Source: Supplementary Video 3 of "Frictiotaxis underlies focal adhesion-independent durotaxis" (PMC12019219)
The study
The authors build narrow channels moulded in agarose on a PEG-coated glass coverslip and film single confined cells moving inside them. Agarose concentration sets the wall stiffness, which can be made uniform or graded along the channel. They ask whether cells that move without focal adhesions respond to the mechanics of their surroundings.

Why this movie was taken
It belongs to the comparison of channels of uniform stiffness with channels carrying a stiffness gradient. The cells are Walker 256 carcinosarcoma cells of a non-adherent subline, in medium without serum. Two channels are stacked, one above the other, in a greyscale transmitted-light view, with one cell in each. The frames carry no labels; the paper's figure names uniform and graded channels, but which strip is which, and which end is stiffer, is not marked. Magenta is probably the nuclear marker used for tracking (the paper also mentions a pseudocoloured membrane). Channels are about 10 µm wide. Movie length 40 min over 26 frames, so roughly 1.6 min per frame; scale bar 50 µm according to the description.

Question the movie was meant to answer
How does each cell move along its channel over time, and does this differ between uniform and graded stiffness?

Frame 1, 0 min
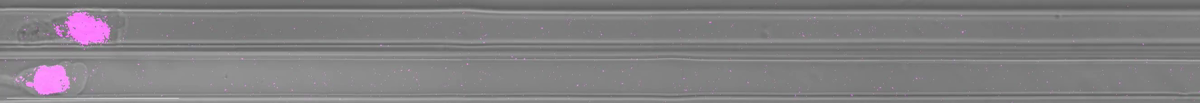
One Walker carcinosarcoma cell is in view in each channel, and it must push itself along without gripping the walls through focal adhesions. In earlier work on this non-adherent subline, confined cells put out a rounded, bleb-like front. Myosin II contracts the actin cortex, which flows toward the rear, and weak non-specific friction with the walls turns that flow into forward movement. Because this needs only confinement and friction, it is unclear whether such a cell can sense wall stiffness. The experiment asks whether a cell in a stiffness gradient moves differently from one between uniform walls; which channel is which is not marked.

At the start, both cells sit near the same end of the imaged stretch, with long empty channel on one side. Each nearly spans its channel, so it is probably touching both side walls, as friction-driven movement requires. The marker, probably nuclear, fills a large compact area in each cell, though the saturated signal may exaggerate nuclear size. Pale, smooth cytoplasm bulges beyond it toward the open channel, most clearly in the lower cell, while darker, granular material lies on the opposite side in the upper one. This asymmetry suggests both cells are already polarised toward the open channel, but one frame cannot show movement or cortical flow.

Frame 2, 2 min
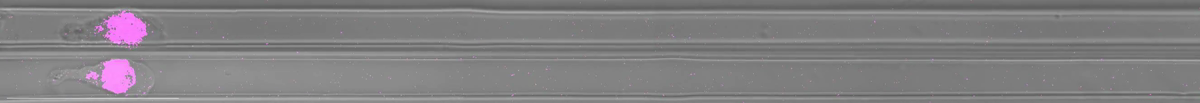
Both cells are migrating toward the open channel, confirming the polarity inferred at the start. Taking the channel width as about 10 µm, the nuclear signal advanced by roughly one channel width in the upper cell and nearly two in the lower. This is fast, but within reach of friction-driven movement, which has no adhesions to assemble and release.

Front, nucleus and rear advance together, so each cell is moving bodily rather than only extending its front. The lower cell is now pear-shaped, with a broad, smooth front ahead of the nucleus and a narrow rear. Wall contact is therefore probably concentrated along the wide part, while myosin II probably squeezes the rear and drives cortex backward; neither is labelled here. The small marker patches behind both nuclei could be nuclear lobes or other stained material.

The lower cell's lead may be ordinary cell-to-cell variation; one interval cannot tie it to stiffness.

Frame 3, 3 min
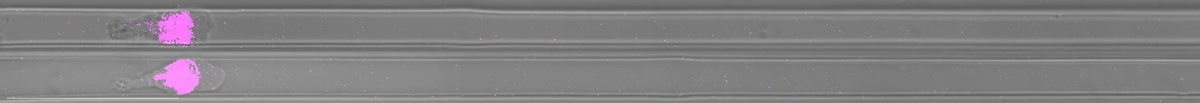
Both cells keep migrating in the same direction, with no pause or reversal, so their front-rear polarity is holding. On the assumed channel width, the upper nucleus advanced about 1.5 channel widths and the lower one a little under two. That is roughly 9 and 11 µm/min, with the upper cell faster than before. The lower nucleus has now drawn level with or slightly passed the upper one; the "lead" I mentioned at 2 min was in speed, not position.

Each rear moves up nearly as far as its front, and neither cell is stretched out behind an anchored tail. This fits movement without strong attachments, in which rear contraction probably drives cytoplasm into the front. The lower cell keeps its smooth front lobe and thin tail; its marker now tapers rearward and has absorbed the separate patch, which may be nuclear deformation or just thresholding of a dim signal.

The speed difference has narrowed, which weakens any early link to stiffness.

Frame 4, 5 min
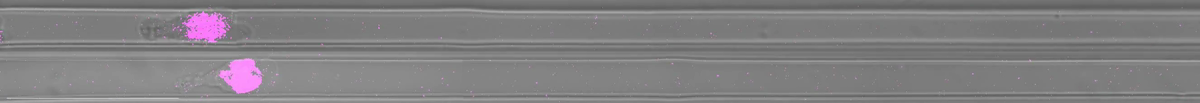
The lower cell keeps its pace while the upper one slows, so they are now clearly separating without either losing polarity. On the assumed channel width, the lower nucleus advanced about 1.7 channel widths (near 11 µm/min, as before), and the upper one a little under one (roughly 5 to 6 µm/min, down from 9). The upper cell's front, nucleus and rear all slowed together, so it was moving less as a whole rather than being held by its tail. Weaker cortical flow or poorer coupling of that flow to the walls could each explain this.

In the lower cell, the rear and nucleus moved up somewhat more than the faint front edge, so the cell has probably shortened. Rear contraction may be pushing the nucleus into the front lobe. Its marker is compact again, so the earlier taper was transient.

The speed gap narrowed and has now reopened, so speeds fluctuate from interval to interval, and a stiffness effect still cannot be judged.

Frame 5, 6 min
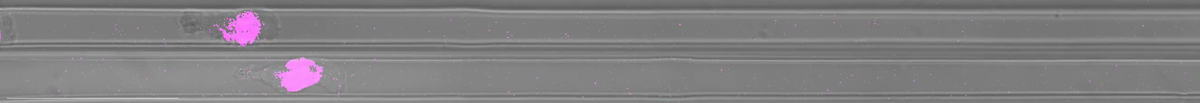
The upper cell is recovering some speed while the lower one keeps its pace, so the slowdown at 5 min was a dip and not the start of a stall. On the assumed channel width, the upper nucleus advanced slightly over one channel width (about 7 µm/min) and the lower one about 1.7 (near 11 µm/min).

In the upper cell, the granular rear and nucleus moved up further than the front edge, so the cell shortened and its nucleus now sits close behind the front. Rear contraction is probably pushing the contents forward faster than the front expands. The lower cell's front, nucleus and narrow rear advanced almost equally, as expected if cortical flow and wall friction are steadily matched.

The lower cell's steadier, faster movement could reflect its channel or simply stronger contractility. At the starting edge of the upper channel, a second cell pushes its rounded front into view, with a bright rim and marker behind it, so that channel holds more than one cell. It is some 50 µm behind the first cell and cannot be touching it.

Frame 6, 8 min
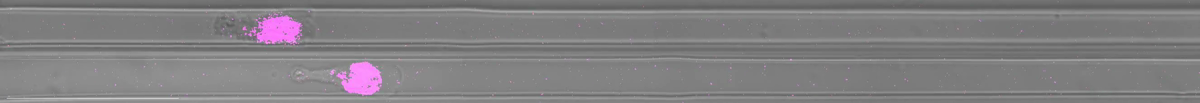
The lower cell is drawing its rear into a thin neck ending in a small rounded knob, a uropod-like shape, while it keeps migrating at its earlier pace. Its nucleus advanced about 1.7 channel widths (near 11 µm/min), slightly more than its front or rear, so the nucleus is shifting forward within the cell. Myosin II contraction probably squeezes the neck and pushes contents toward the front. Brief drag on the knob could also stretch it, but the knob still moved well forward, so it is not firmly anchored.

The upper cell holds its recovered speed, about one channel width (6 to 7 µm/min). Its front, nucleus and granular rear advanced nearly equally, so the shortening seen at 6 min has stopped.

The speed gap therefore persists, but with one tracked cell per condition it cannot yet be tied to stiffness. The second cell in the upper channel has drawn back almost out of view, so it is not following the first one into the channel.

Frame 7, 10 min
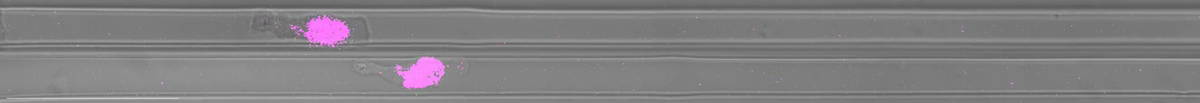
The upper cell is speeding up and lengthening as its front extends faster than its rear follows. On the assumed channel width, its nucleus advanced about 1.4 channel widths (8 to 9 µm/min, up from 6 to 7). The pale lobe ahead of the nucleus has grown and looks blunt, spanning much of the channel, while the granular rear moved up less. This reverses the shortening seen at 6 min. Cytoplasm squeezed forward by cortical contraction is probably now inflating the front, which may also enlarge its frictional contact with the walls.

The lower cell keeps its pace, about 1.7 channel widths (near 11 µm/min), with its tail following almost equally. The tail is now a tapered loop with a less distinct knob, so the uropod-like shape changes without slowing the cell. Its marker has become oblique and uneven, perhaps as the nucleus turns or deforms.

The speed gap has narrowed again, through the upper cell's acceleration. Whether this reflects wall stiffness or another fluctuation is still unclear.

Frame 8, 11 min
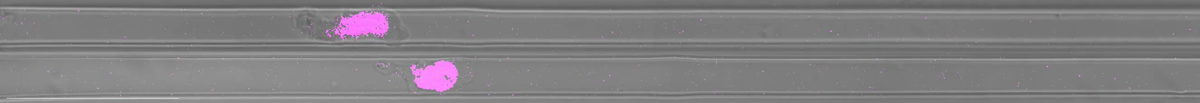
The lower cell slows sharply for the first time, and the upper cell is now the faster of the two. On the assumed channel width, the lower nucleus advanced only about 0.4 channel widths (2 to 3 µm/min, down from about 11), while the upper one advanced about one (6 to 7 µm/min).

The lower cell still points the same way. Its long tail loop has become short and faint, so the rear has probably drawn in while the nucleus slowed, which argues against an anchored tail holding it back. Weaker cortical flow, slipping at the walls or a pause in front expansion could each explain this.

In the upper cell, the granular rear moved up more than the front or nucleus, reversing some of the lengthening seen at 10 min. Its marker is longer, perhaps because the nucleus is being stretched along the channel axis.

The lower cell's steadiness, which I had thought might reflect its channel, was therefore not lasting. One interval cannot show whether stiffness is involved.

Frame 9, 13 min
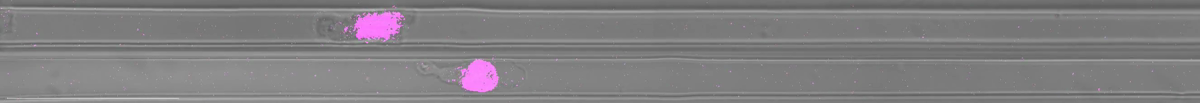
The lower cell is migrating quickly again while the upper one slows, so the lower cell's stop at 11 min was a brief pause that left its polarity intact. On the assumed channel width, the lower nucleus advanced about 1.3 channel widths (roughly 8 µm/min, up from 2 to 3), and the upper one about 0.4 (near 3 µm/min).

The lower cell's front moved furthest, about 14 µm, and a clear lobe now lies ahead of its rounded, compact nucleus. During the pause its rear had drawn in while the front barely advanced; now the front re-expands. Pressure from continued rear contraction probably drives this recovery. A tapering neck and tail loop are distinct again and have moved about 12 µm forward, so the cell regains the length it lost in the pause.

The upper cell's granular rear advanced more than its front, so the cell shortened as it slowed, much as at 6 min.

Both cells alternate between fast and slow phases, so the change of leader says little about stiffness.

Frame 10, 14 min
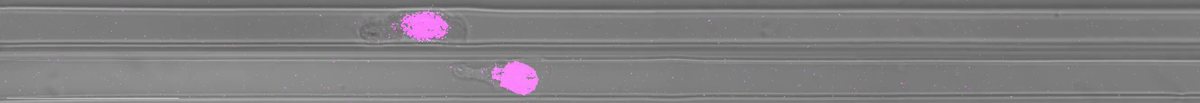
The upper cell has resumed fast migration, so its slowdown at 13 min was another dip that left its polarity intact. On the assumed channel width, its nucleus advanced about 1.3 channel widths (8 to 9 µm/min, up from near 3). Front, nucleus and granular rear moved almost equally, so the whole cell sped up without stretching. A broad front lobe nearly spans the channel, which probably keeps enough wall contact for renewed cortical flow to drive it forward.

The lower cell advanced slightly less, about 1.1 channel widths (near 7 µm/min), with its tail loop following. Its nucleus has moved into the front lobe, little of which is now distinct ahead of it. Rear contraction may be pushing the nucleus forward faster than the front expands, though the lobe's faint edge could simply have lost contrast.

The upper cell was faster this time, so the changes of leader still look like fluctuations in each cell's own contractile drive or wall coupling; a stiffness effect remains untested.

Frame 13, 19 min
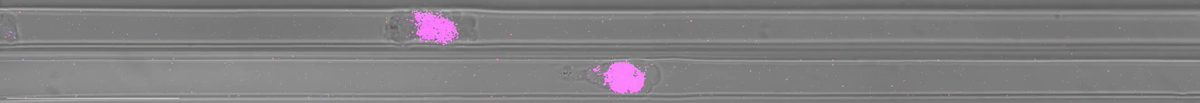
The upper cell nearly stalls while the lower cell keeps migrating and then accelerates. The upper nucleus barely moved for about 3 min, then resumed at roughly 2 µm/min. Its granular rear advanced about 8 µm against 3 µm at the front, so the cell shortened, and that rear broadened from a narrow tail to nearly fill the channel. Its front sits at a fixed step in one wall, where the channel narrows by about 0.5 µm. Weak cortical flow, slipping, or resistance at the step could each limit net movement.

The lower nucleus travelled about 31 µm, rising from about 5 to 9 µm/min. It flattened across the channel, stretched lengthwise and rounded again, consistent with transient squeezing. The front lobe expanded ahead of it, and the tail kept pace.

Beside the lower cell's widest part, the wall line bows outward by less than 0.2 µm and is straight again once the cell has passed. The cell may be pressing into compliant agarose, which would give it mechanical contact with wall stiffness, but refraction by the cell could mimic so small a shift.

The second cell's rounded front is back at the upper channel's starting edge and stays there. It is about 100 µm behind the stalled cell, so contact between them cannot explain the stall.

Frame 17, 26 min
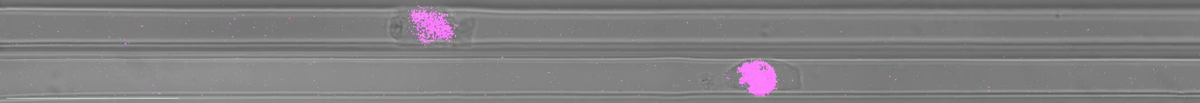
The upper cell has stalled, while the lower cell migrates on in a surge, pause and surge. The upper nucleus slips back about 2 µm, then hardly moves. Its front withdraws about 3 µm and re-extends as a narrow, irregular lobe, while its granular rear, now broad and rounded, creeps up slightly. The two ends look more alike than they did during migration, so polarity is probably weakening. The cell still spans much of the channel, so confinement alone is not driving net movement; balanced or weak cortical flow, or slipping, could explain this.

The lower nucleus travels about 39 µm, at roughly 9, 2, 7 and then 6 µm/min. In the pause its front stops and broadens across the channel as the tail catches up, so the cell shortens. Continued rear contraction probably then helped re-expand the front.

Where the lower wall line seemed to bow, a shallow slope exists before the cell arrives and after it passes, so my inferred wall deformation may partly be fixed channel shape. The second cell has withdrawn out of view from the upper channel's starting edge, which leaves the way back open.

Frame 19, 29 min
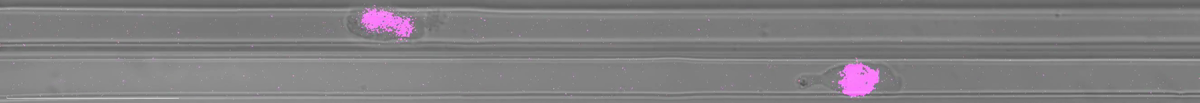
The upper cell reverses polarity and migrates back toward where it started, ending its stall. Its nucleus first moves back about 2 to 3 µm, then about 10 µm in the next interval (6 to 7 µm/min). The former rear now leads as a smooth, rounded edge, while granular material trails on the opposite side. This makes passive slipping unlikely: contractile cortex has probably reassembled at the old front, reversing cortical flow. The stall may therefore have been a gradual loss of polarity. The marker lengthens along the channel, perhaps as the nucleus is squeezed.

The lower cell accelerates forward from about 8 to 10 µm/min, with front, nucleus and tail nearly in step. A slight outward bow of its wall travels with its widest part and straightens behind it, so fixed channel shape alone cannot explain the bow. Wall deformation is again plausible, though refraction remains possible.

One reversal could reflect stiffness sensing or spontaneous repolarisation.

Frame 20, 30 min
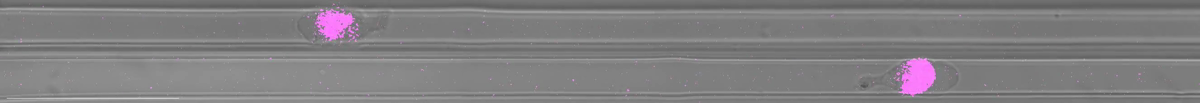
The upper cell's reversal has become sustained, fast migration. On the assumed channel width, its nucleus travels about 15 µm back toward the start (9 to 10 µm/min), matching its best forward speed. Its trailing granular material moves about 16 µm and its new front about 13 µm, so the whole cell travels, shortening a little as the new rear draws in. This supports true repolarisation, with cortical flow probably now running toward the former front. Its contractile drive and wall friction are evidently still adequate, so the earlier stall probably reflected lost polarity or local conditions. The lengthened marker has become compact again, so the nuclear stretching was transient.

The lower cell migrates on at about 11 µm/min, with its front, nucleus and knobbed tail advancing almost equally. Its marker rounds up and nearly spans the channel, and the wall line bends slightly outward beside it. Close wall contact is therefore likely, but optical distortion could still mimic deformation.

The cells now move fast in opposite directions; without knowing the stiffness layout, this cannot be called a response to a gradient.

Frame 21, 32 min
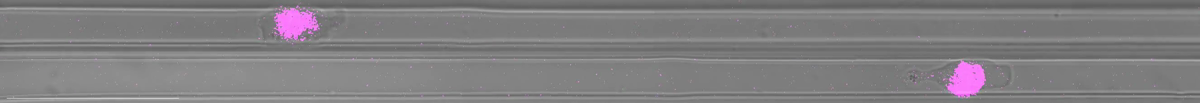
Both cells keep migrating fast in opposite directions, so the upper cell's reversed polarity has now held for several intervals. Its nucleus travels about 12 µm further back toward the start (7 to 8 µm/min, slightly slower than before). The granular tail follows at least as far as the new front, so contraction at the new rear is probably keeping up.

The lower nucleus advances about 15 µm (9 to 10 µm/min) and its tail knob keeps pace. Its front moves slightly more and becomes blunter, so the cell lengthens a little as the front lobe probably fills with cytoplasm pushed from behind. The neck is clear of both walls, leaving the broad body as the likely site of friction. The wall has straightened where the nucleus was and bends outward beside its new position, as elastic agarose pushed by the passing cell would, though refraction could still travel with it.

Stiffness sensing remains unproven.

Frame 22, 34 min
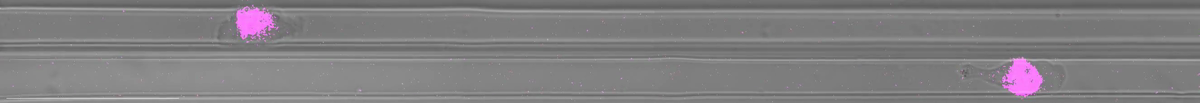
Both cells keep their polarity and keep moving fast in opposite directions. The upper cell's nucleus travels about 12 µm further back toward the start (7 to 8 µm/min, as before). Its leading edge and the tip of its tail advance by the same amount, so the cell holds its length while its tail becomes a smooth cone. Contraction at the new rear is probably keeping pace with the front, and nothing suggests an anchor holding the tail.

The channel wall lines beside the upper cell are also displaced outward, by about 0.2 to 0.3 µm, and the stretch the cell has just left is back in line. The same travelling bow thus appears beside both cells. Elastic agarose pushed aside by a passing body would do this, but a shift this small centred on the thick nuclear region could also be refraction. Pushing would give an adhesion-free cell mechanical contact with wall stiffness, but would not show that it senses it.

The lower cell advances about 16 µm (near 10 µm/min), with front, nucleus and tail knob nearly in step, consistent with steady cortical flow and friction.

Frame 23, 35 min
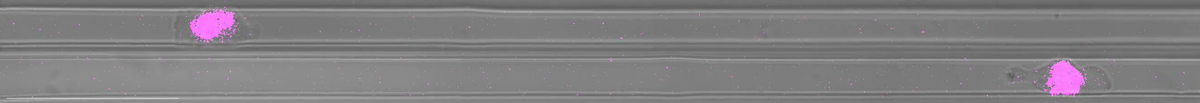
Both cells keep migrating in opposite directions, now at nearly equal speed. On the assumed channel width, the upper cell's nucleus travels about 12 µm further back toward the start (7 to 8 µm/min). Its leading edge and rear move equally, so it again holds its length. The marker becomes longer and oblique, perhaps because the nucleus is squeezed or turning, without slowing the cell.

The lower nucleus advances about 12 to 13 µm (near 8 µm/min, slightly slower than before), with the front and tail knob keeping up or slightly ahead. The wall was nearly level beside the front lobe, and this same stretch now bows outward as the nucleus reaches it, while the narrow neck behind stands clear of both walls. If the bow is real deformation, pushing is strongest around the bulky nuclear region; but that is also the thickest part of the cell, where refraction would imitate it best.

Matched speeds in opposite directions give no evidence of a stiffness-dependent difference in speed here.

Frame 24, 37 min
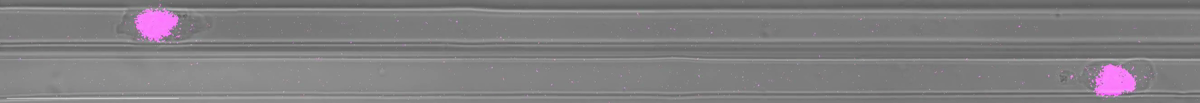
Both cells keep their polarity and migrate quickly in opposite directions, and the upper one speeds up. On the assumed channel width, the upper nucleus travels about 16 µm further back toward the start (near 10 µm/min, up from 7 to 8). Its front advances about 17 µm but its rear only about 13, so the cell stretches as it accelerates and a tapering tail forms. Faster front expansion, or faster cortical flow better coupled to the walls, is probably outrunning rear retraction for the moment. Its oblique marker is compact again, so that deformation was transient.

The lower nucleus advances about 14 µm (near 9 µm/min). Its tail knob moves slightly further than its front, so the cell shortens a little, probably as rear contraction draws the neck in. The granular knob holding a small marker spot follows freely, again arguing against an anchor.

The lower nucleus now lies closer to one side wall, and the opposite wall beside it looks nearly level. The bow is therefore less evident here, and pushing by the nuclear region may be uneven or intermittent.

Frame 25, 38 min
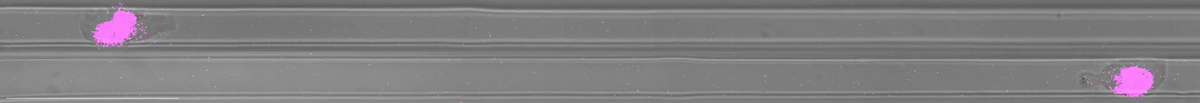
The lower cell slows while the upper one keeps migrating back toward the start in its stretched shape; both keep their polarity. On the assumed channel width, the upper nucleus travels about 12 µm (7 to 8 µm/min, down from 10). Its front moves about 10 µm and its rear about 11, so rear retraction has caught up with the slower front and the stretching seen at 37 min has stopped. The tail stays long but is broader and blunt-ended. Its marker is oblique and drawn out again, so the nucleus probably deforms repeatedly without stopping the cell.

The wall that bowed outward beside the upper nucleus has returned to line as the nucleus moved on, consistent with elastic agarose recoiling, though refraction remains possible.

The lower nucleus advances only about 5 µm (near 3 µm/min), its front slightly less and its tail knob slightly more. The cell shortens, so rear contraction probably continues while the front stalls, much as in its earlier pause. That resemblance favours ordinary fluctuation over a stiffness response.

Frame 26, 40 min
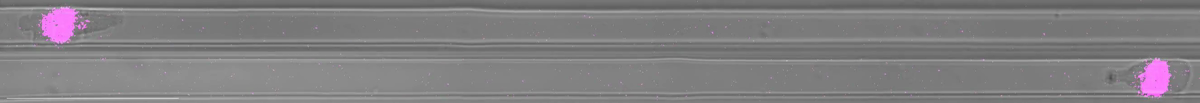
The upper cell speeds up back toward its starting end, while the lower cell moves on slowly; neither changes polarity. On the assumed channel width, the upper nucleus travels about 16 µm (near 10 µm/min). Its leading edge moves about 18 µm and its long, tapering tail about 15, so the front again outruns rear retraction as the cell accelerates, without the tail being anchored. The marker is compact again, with small patches behind it that may be nuclear lobes or dim-signal thresholding. The wall bow has moved along with the nucleus and the vacated stretch is straight, again suggesting elastic agarose, with refraction still possible.

The lower nucleus advances about 6 µm (near 4 µm/min) and flattens across the channel, probably compressed lengthwise. Its front and tail knob move about equally, so the shortening has stopped.

Overall, the lower cell crossed nearly the whole imaged stretch in one direction despite pauses, while the upper one stalled and returned. The clearest difference is persistence, not top speed. Directional bias from stiffness is possible, but two cells in unidentified channels cannot show it.

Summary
These Walker cells migrate without focal adhesions. From earlier work, actomyosin cortex flowing rearward against wall friction can drive confined cells without specific adhesions (shown for zebrafish cells in PMC4328143), while rear contraction pushes cytoplasm into a rounded front; flow and myosin are not labelled here. At 0 min both cells point toward the open channel, and by 8 min both are moving that way, the lower one at about 11 µm/min. It pauses near 11 min and again near 22 min, and slows from 38 min, but never reverses. In all it travels roughly 320 µm. The upper cell advances about 100 µm at fluctuating speed and nearly stalls from about 14 to 26 min. During the stall it shortens and its narrow rear broadens to fill the channel; it then repolarises by 29 min. Its former rear becomes the front, granular material trails on the opposite side, and by 40 min it is back slightly beyond its starting point. In both cells tails follow without sign of firm anchorage, and nuclei deform transiently. A second cell's front shows repeatedly at the upper channel's starting edge up to 19 min and then withdraws, never near the stalled cell.

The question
The movie answers this partly. It clearly shows how each cell moves: the lower persistently in one direction (0, 8, 19, 32 and 40 min), the upper out, stalled and back (19, 32 and 40 min). Their best speeds are similar, about 9 to 12 µm/min, so the main difference is directional persistence. The authors describe this movie as showing durotaxis, but these two tracks alone do not show that graded stiffness causes the difference. The strips and stiffer ends are unmarked, and there is one tracked cell per channel. One-way travel in a gradient and back-and-forth movement between uniform walls would fit a stiffness bias, but a reversal caused by a gradient would fit too. The upper channel is also slightly narrower, about 8 to 9 µm against 9 to 10. In confined T cells and neutrophils, the bias toward stiffer gel was established from many tracks compared with uniform gels (PMC11643633); the same is needed here.

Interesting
First, the upper cell stalls with its front at a fixed step where its channel narrows by about 0.5 µm (19 min), and the lower cell's pause near 22 min is at a similar step. Local width or wall mechanics may disturb cortical flow or polarity. Confidence is low, since the lower cell passes its step and also slows elsewhere; channels with designed width steps would test it.

Second, the wall lines often shift outward by about 0.1 to 0.3 µm beside the bulky nuclear region and return after the cell passes. The cell may be deforming agarose and so probing its stiffness. Confidence is low: refraction could mimic this, and in the study's own bead movie (1% agarose, focused on the channel roof) beads embedded in the gel stay within about 0.05 µm while a cell moves past. Beads in the side walls, at several stiffnesses, would settle it.

Third, in several slow phases the front stalls while the rear catches up, and the upper cell reverses only after a long stall in which its rear broadened. Front expansion may fail before rear contraction does, and prolonged failure may let polarity collapse. In the study's actin movie, a reversing cell likewise broadens its rear and evens out its actin before actin gathers at the old front. The shortening is fairly certain, the mechanism speculative. Imaging myosin II and cortical actin through such pauses, with local myosin activation or inhibition, would test it.

